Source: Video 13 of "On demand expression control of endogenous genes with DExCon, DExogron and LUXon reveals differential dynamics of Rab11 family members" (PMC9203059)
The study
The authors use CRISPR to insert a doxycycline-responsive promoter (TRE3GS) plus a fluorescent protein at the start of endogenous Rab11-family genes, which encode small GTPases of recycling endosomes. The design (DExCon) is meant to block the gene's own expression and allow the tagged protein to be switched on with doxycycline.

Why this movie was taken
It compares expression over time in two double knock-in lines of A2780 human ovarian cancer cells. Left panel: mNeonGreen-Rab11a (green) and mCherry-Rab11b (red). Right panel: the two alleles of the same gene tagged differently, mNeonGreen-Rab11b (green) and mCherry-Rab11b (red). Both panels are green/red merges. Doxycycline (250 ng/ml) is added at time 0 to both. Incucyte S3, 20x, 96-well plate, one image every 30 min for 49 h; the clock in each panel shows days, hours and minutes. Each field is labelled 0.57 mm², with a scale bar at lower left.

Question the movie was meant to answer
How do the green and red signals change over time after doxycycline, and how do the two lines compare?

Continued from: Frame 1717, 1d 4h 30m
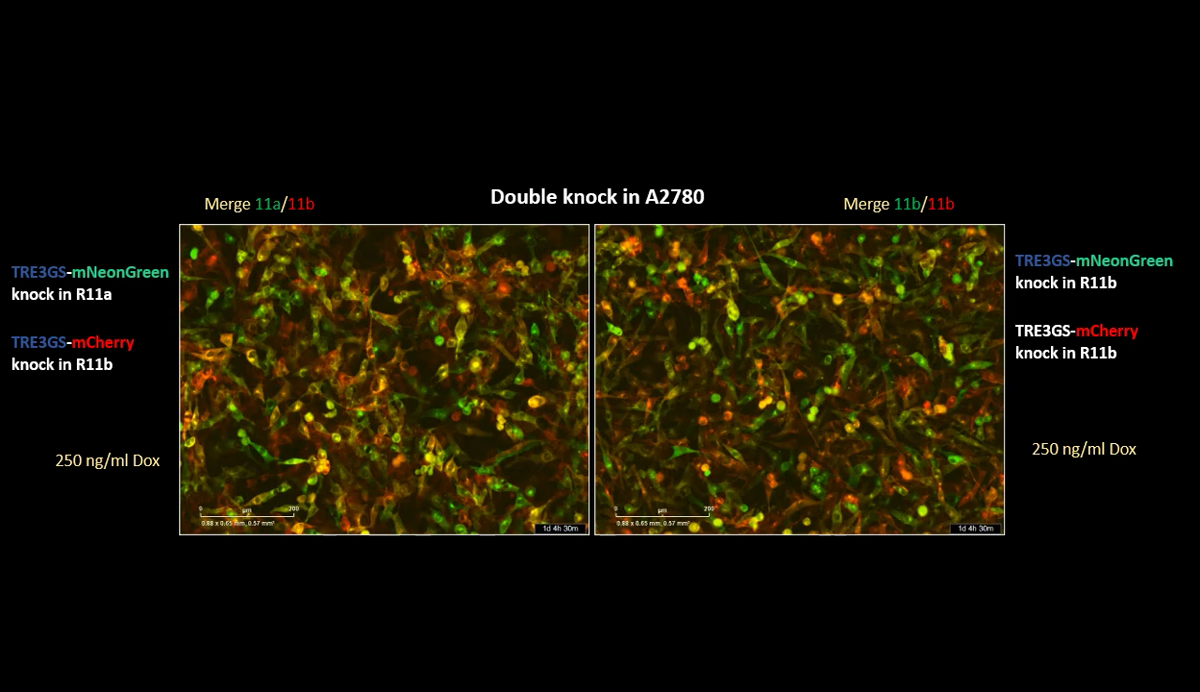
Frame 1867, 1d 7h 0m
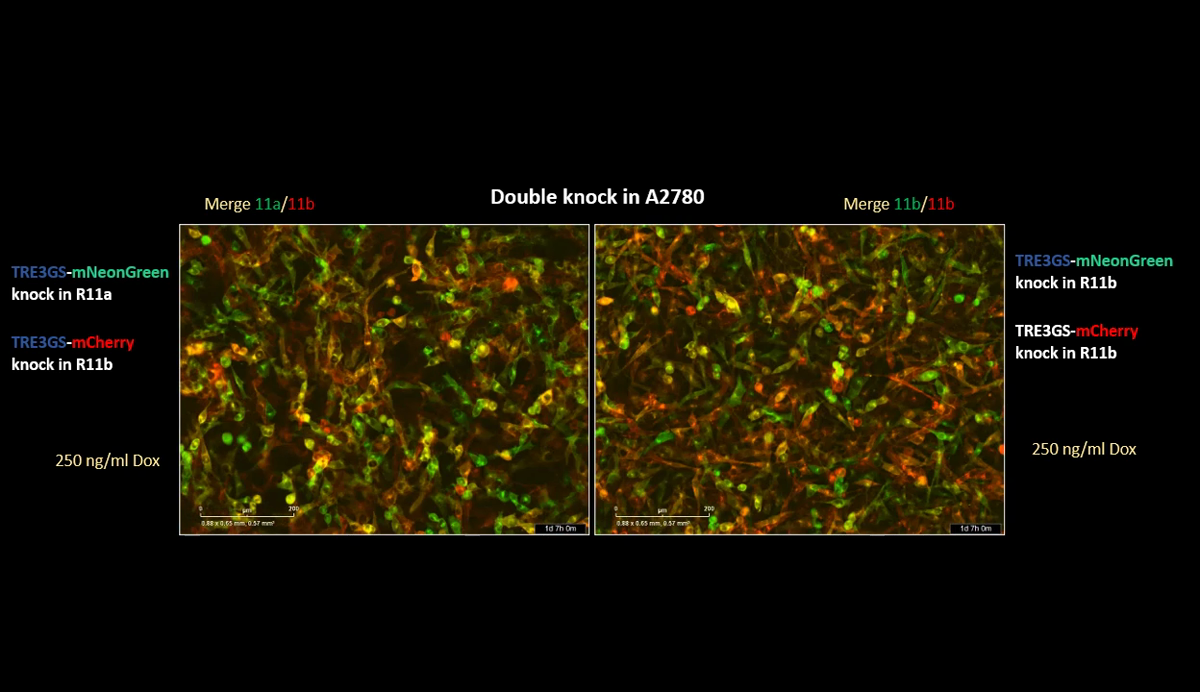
The Rab11b/Rab11b line may still be gaining mCherry-Rab11b slowly: by 31 h more of its spread, elongated cells look mCherry-rich, which rounding cannot explain. The shift is small, and cell movement could contribute. The Rab11a/Rab11b mix barely changes.

The Rab11b/Rab11b cells also show what probably follows division. A double-positive touching pair at 28.5 h is a joined oval mass at 29 h, then flattens into angular, elongating cells with darker centres by 29.5-30 h. These are probably daughters rebuilding adhesions, with Rab11b excluded again from re-formed nuclei. They keep both tags, so the inherited ratio outlasts rounding. An mNeonGreen-rich pair stays compact longer, until about 29.5 h, then appears to separate into tapered bodies at 30 h.

Rab11 supports integrin recycling in other cells, but without an uninduced comparison this respreading cannot be credited to the fusions.

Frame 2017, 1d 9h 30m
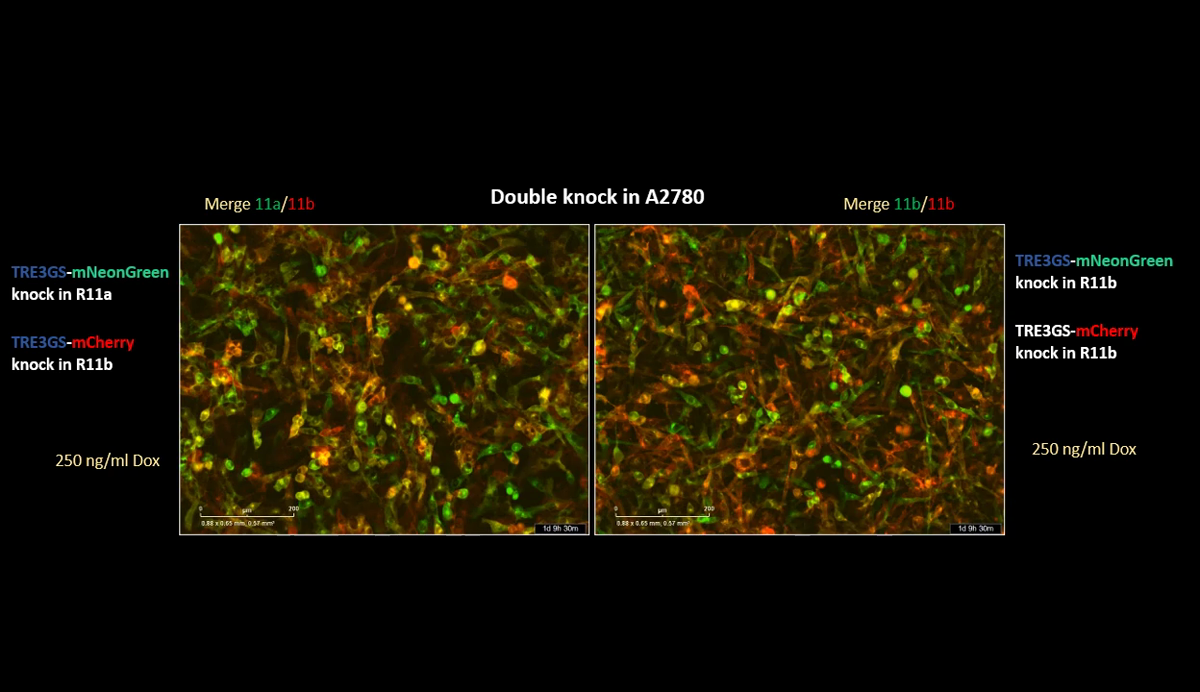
Neither line shows a directional expression shift: the balance of mCherry to mNeonGreen in Rab11b/Rab11b cells, spread ones included, is about the same at 33.5 h as at 31 h. The slow gain suggested at 31 h is therefore not visibly continuing. This fits synthesis nearing balance with turnover and dilution, but both tags now reach the top of an apparently self-adjusting display, which would hide a parallel rise.

Mitosis continues in cells dominated by either Rab11b tag. An mNeonGreen-rich sphere present at 32.5-33 h is replaced by two smaller, matched bodies at 33.5 h. An mCherry-rich sphere at 33 h likewise becomes a touching pair. Neither allele's dominance therefore visibly blocks division.

Another mNeonGreen-rich cell takes longer: it is compact but uneven at 32 h, becomes an unusually large smooth sphere by 32.5 h, and has not split by 33.5 h. This could be a prolonged mitosis, perhaps in a polyploid cell, or rounding through detachment or stress. Without a chromosome marker these cannot be separated, and one cell does not implicate Rab11 expression.

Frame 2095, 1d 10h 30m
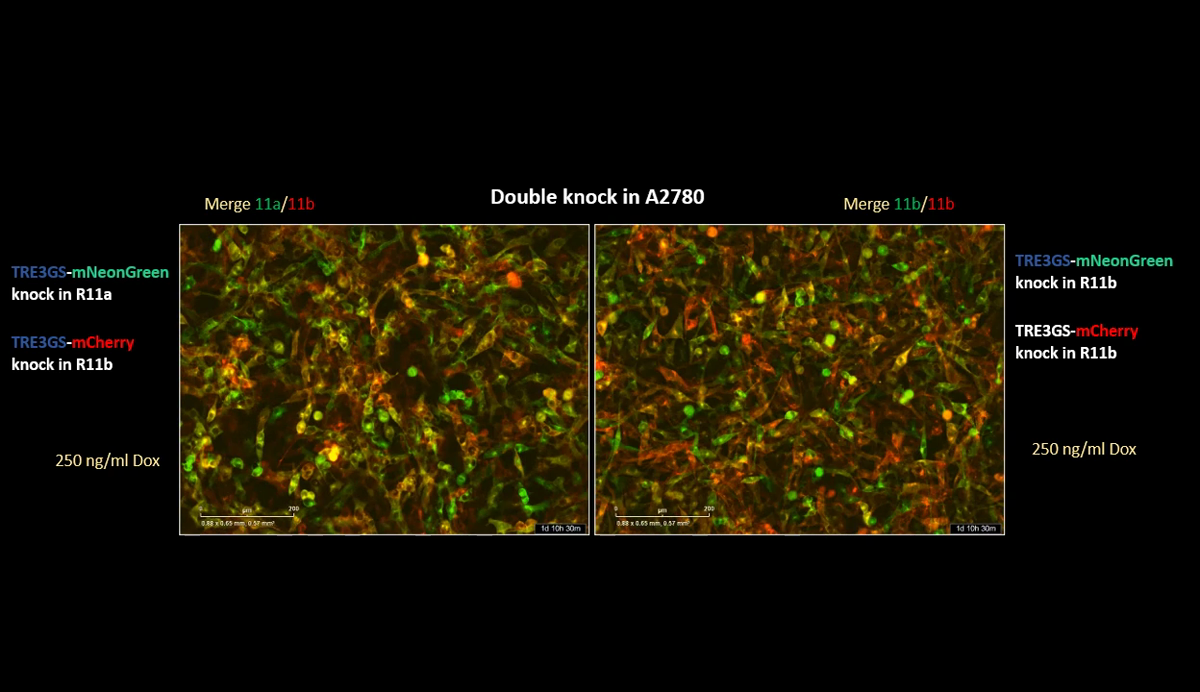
Neither line shows a clear expression shift over this hour, which is too short to test the slow mCherry-Rab11b gain. The clearer change is cells rounding and respreading in the Rab11b/Rab11b line.

An mNeonGreen-rich spread cell with a dark nucleus at 33.5 h is replaced by a compact rounded cell at 34 h, still darker in part, and by a smooth, evenly bright sphere at 34.5 h. This is probably mitotic entry: adhesions are pulled in first, then Rab11b fills the former nuclear space once the envelope breaks down, though thickness could also hide a nucleus.

The reverse change occurs in a compact mCherry-rich cluster, which separates by 34 h into a long, thin body and a broader cell with a darker centre. These may be daughters rebuilding adhesions.

The unusually large mNeonGreen-rich sphere seems to become an elongated, two-lobed body by 34.5 h. If it is the same cell, slow mitosis becomes more likely than detachment or stress.

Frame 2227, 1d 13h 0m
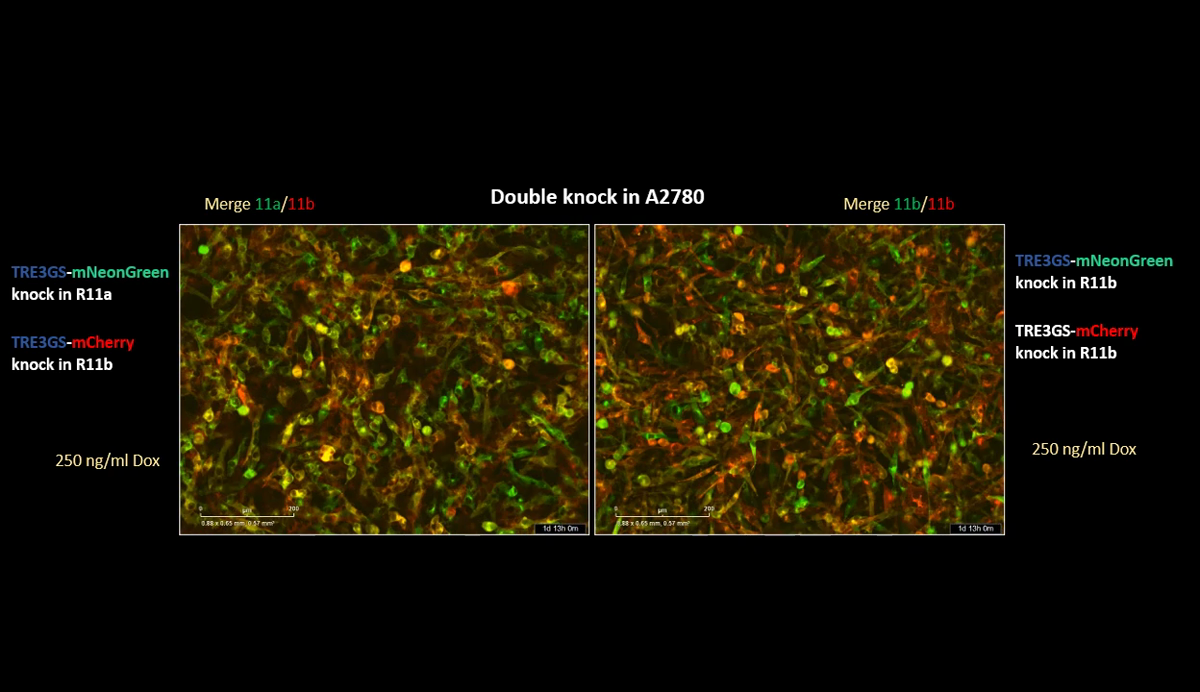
The Rab11b/Rab11b population is still dividing, while neither line shows a directional expression shift that stands out from cell rounding and movement.

An mNeonGreen-rich sphere, probably the one I read as entering mitosis at 34.5 h, is replaced by two smaller touching bodies at 35 h, which supports that reading. The unusually large mNeonGreen-rich sphere is also two matched bodies by 35 h, after about 2 h of rounding, so it was dividing slowly rather than detaching. A double-positive cell is a bright sphere at 35.5 h, slightly elongated at 36 h and a matched touching pair by 36.5 h. Cells that strongly express both Rab11b alleles therefore also divide and pass on both tags together.

Not every rounded cell progresses this way. Another mNeonGreen-rich cell pulls in to a rounded shape between 35.5 and 36 h, but keeps a darker interior and has not split by 37 h. The retained dark zone suggests an intact nucleus, so this may be slow mitotic entry or interphase rounding.

A double-positive cell with several dark compartments persists undivided throughout, probably multinucleate or vacuolated.

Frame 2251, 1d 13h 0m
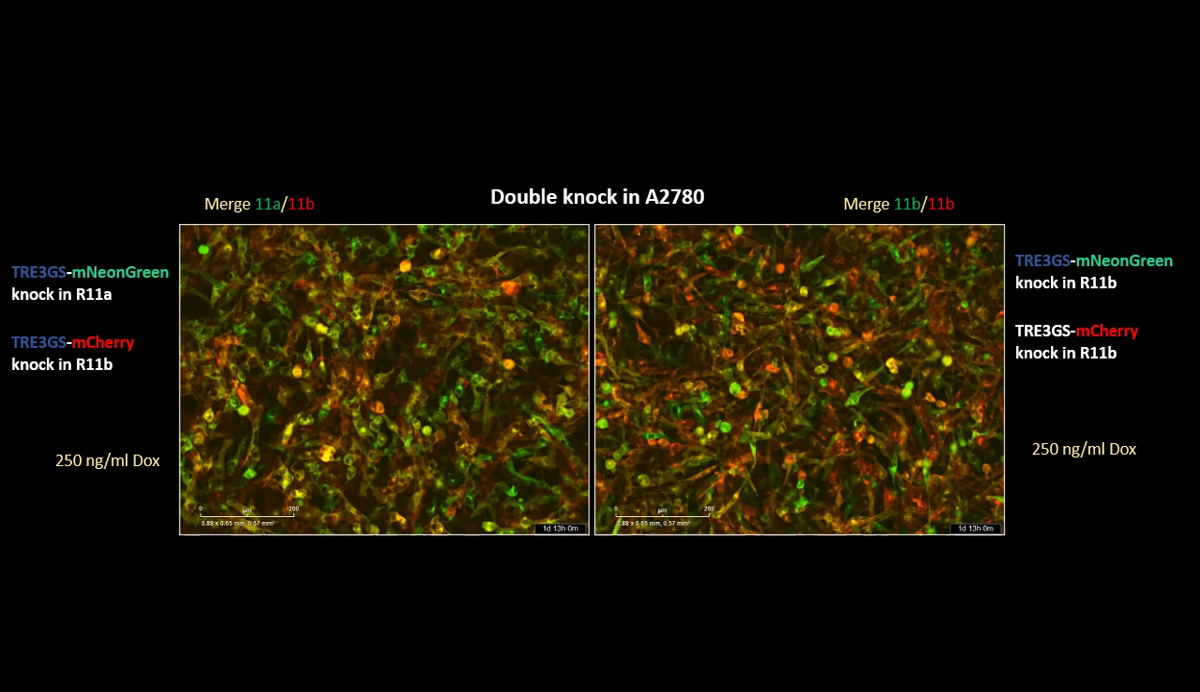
No biological time passes here: the clock stays at 37 h and every cell keeps its shape, position and mNeonGreen/mCherry ratio. The movie is holding one time point, so this stillness is not evidence that expression has reached steady state or that cells have stopped dividing or moving.

The held view does show the state reached in the Rab11a/Rab11b line. Neighbouring cells still range from mainly mNeonGreen-Rab11a through double-positive to mainly mCherry-Rab11b, so about a day and a half of induction has not evened out their ratios. This fits lasting differences in allele output or in which alleles work. Many spread cells have a dark nucleus within labelled cytoplasm, as expected for Rab11 on cytoplasmic membranes. Whether mCherry-Rab11b is still slowly accumulating in the Rab11b/Rab11b line remains open.

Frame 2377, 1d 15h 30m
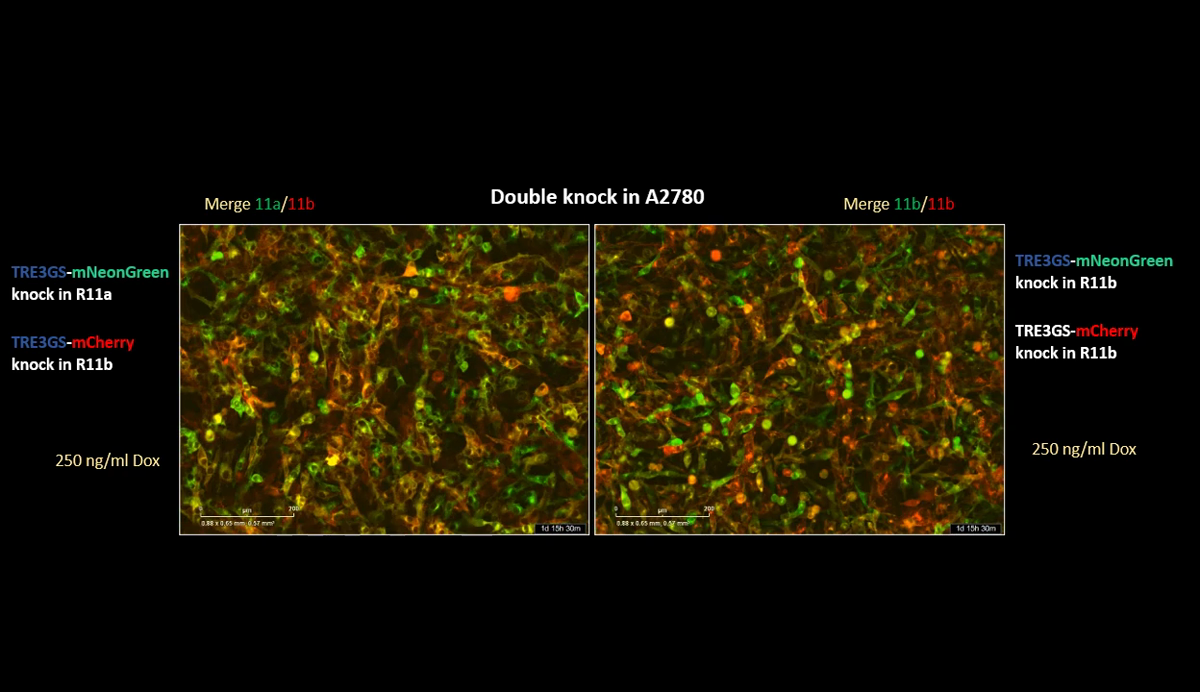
The Rab11b/Rab11b cells keep cycling between rounding and respreading, while neither line shows an expression shift clearly larger than changes in cell shape. The Rab11a/Rab11b mix leans, at most, slightly toward mCherry-Rab11b.

An mNeonGreen-rich cell becomes a large, evenly bright sphere by 38.5 h and stays round at 39 h. By 39.5 h smaller rounded bodies occupy its place, consistent with mitosis, although an adjacent rounded neighbour prevents a clean count of daughters. Beside it, a touching mNeonGreen-rich pair, probably the daughters of the unusually large sphere, is compact at 37-38 h and irregular at 38.5 h. A tapered, spread cell lies there by 39.5 h, probably a daughter rebuilding adhesions more than 4 h after the split. The double-positive pair from 36.5 h stays compact and touching to 38.5 h, then shows a single round outline from 39 h, either because one daughter lies behind the other or because they have rejoined.

A different double-positive cell fares otherwise. It was a sphere at 36 h and lobed at 36.5-37 h, opens by 37.5 h into one outline with several dark compartments, then flattens and dims. Multiple nuclei re-forming after failed cytokinesis would explain this, as would vacuoles.

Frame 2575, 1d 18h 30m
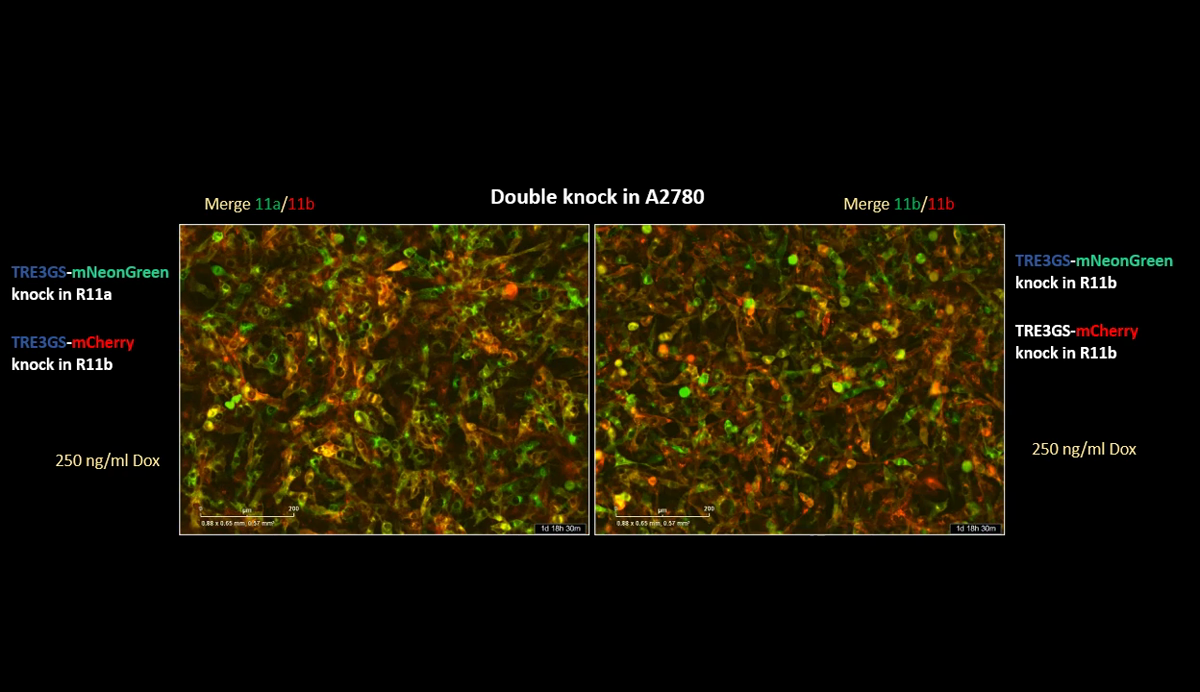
Neither population shows a clear directional expression shift: the balance of mCherry to mNeonGreen in both lines at 42.5 h lies within the swings seen since about 30 h. Neighbouring cells still differ widely in ratio, so the allele mosaic has not evened out.

Rab11b/Rab11b cells keep dividing: a sphere at 42 h is replaced by two smaller bodies at 42.5 h. Beside it, an mNeonGreen-rich spread cell compacts around a dark centre by 41.5 h, then becomes an evenly bright sphere by 42 h and stays round, consistent with mitotic entry. A double-positive sphere at 39.5-40.5 h shows two lobes again at 41 h, each with a dark centre by 41.5 h. It traces back to the pair that formed at 36.5 h, too recently for another cell cycle, so these are probably the same two daughters, or two nuclei in one rejoined cell, with Rab11b excluded from re-formed nuclei.

A ring-like cell at 40 h looks solid at 40.5 h, then becomes lobed and, by 41.5 h, holds several dark-centred compartments. Nuclei re-forming after multipolar division or failed cytokinesis would fit, though clustered neighbours or vacuoles remain possible, and nothing ties this to Rab11 induction.

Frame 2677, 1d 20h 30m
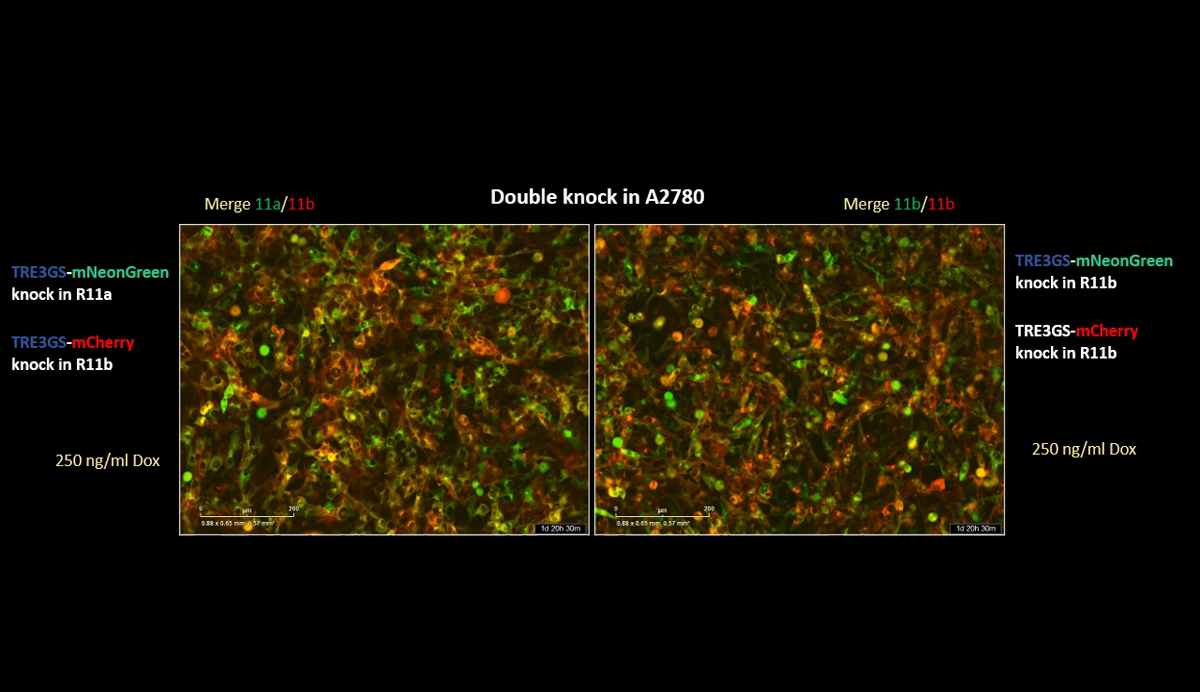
The Rab11b/Rab11b cells are still completing divisions, while neither line shows an expression shift that stands out from rounding and movement over these 2 h.

The mNeonGreen-rich sphere I read as entering mitosis at 42 h stays round and evenly bright to 43 h, then is two smaller touching bodies by 43.5 h. They remain paired and matched at 44.5 h, supporting that reading and suggesting that the daughters have not yet respread. Nearby, a branched mNeonGreen-rich cell draws into a spindle by 43.5 h and shortens by 44 h, probably by releasing adhesions. A sphere and a short body lie there at 44.5 h, but crowding leaves their link to it uncertain.

Two mCherry-rich cells stay rounded throughout without splitting. Mitotic delay, weak attachment or stress could each explain this. A large mCherry-rich round cell in the Rab11a/Rab11b line also persists, so the behaviour is not confined to one line and cannot be attributed to Rab11b induction.

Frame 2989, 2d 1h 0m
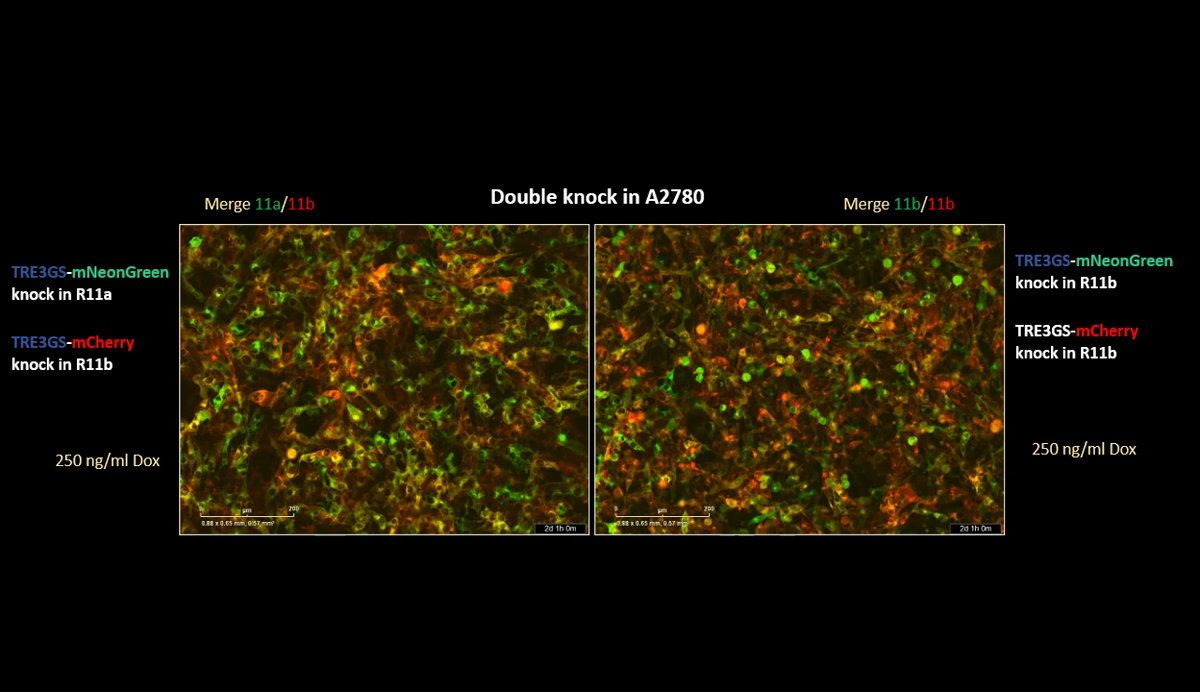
The Rab11b/Rab11b cells now show division through to respreading. The mNeonGreen-rich daughters paired at 44.5 h stay round to about 46.5 h, elongate by 47 h and form a branched, dark-centred group by 48 h. This is probably adhesion rebuilding, with Rab11b excluded from re-formed nuclei, and it takes hours where the split itself fits within one 30-min step. Division continues: an mNeonGreen-rich sphere at 48 h is a touching pair by 48.5 h, and a double-positive sphere is a matched pair by 49 h.

An mCherry-rich cell stays compact beside an mNeonGreen-rich body throughout without visibly splitting, favouring delay or poor attachment over normal mitosis.

The balance between tags ends close to where it stood at about 30 h in both lines, although a self-adjusting display could hide a parallel rise. Across 49 h, mNeonGreen rose first and mCherry-Rab11b followed in both lines, more slowly in Rab11b/Rab11b. Since that order holds when both tags mark Rab11b, paralogue identity alone cannot explain it; fluorophore properties and allele output probably contribute. Neighbouring cells still differ in ratio.

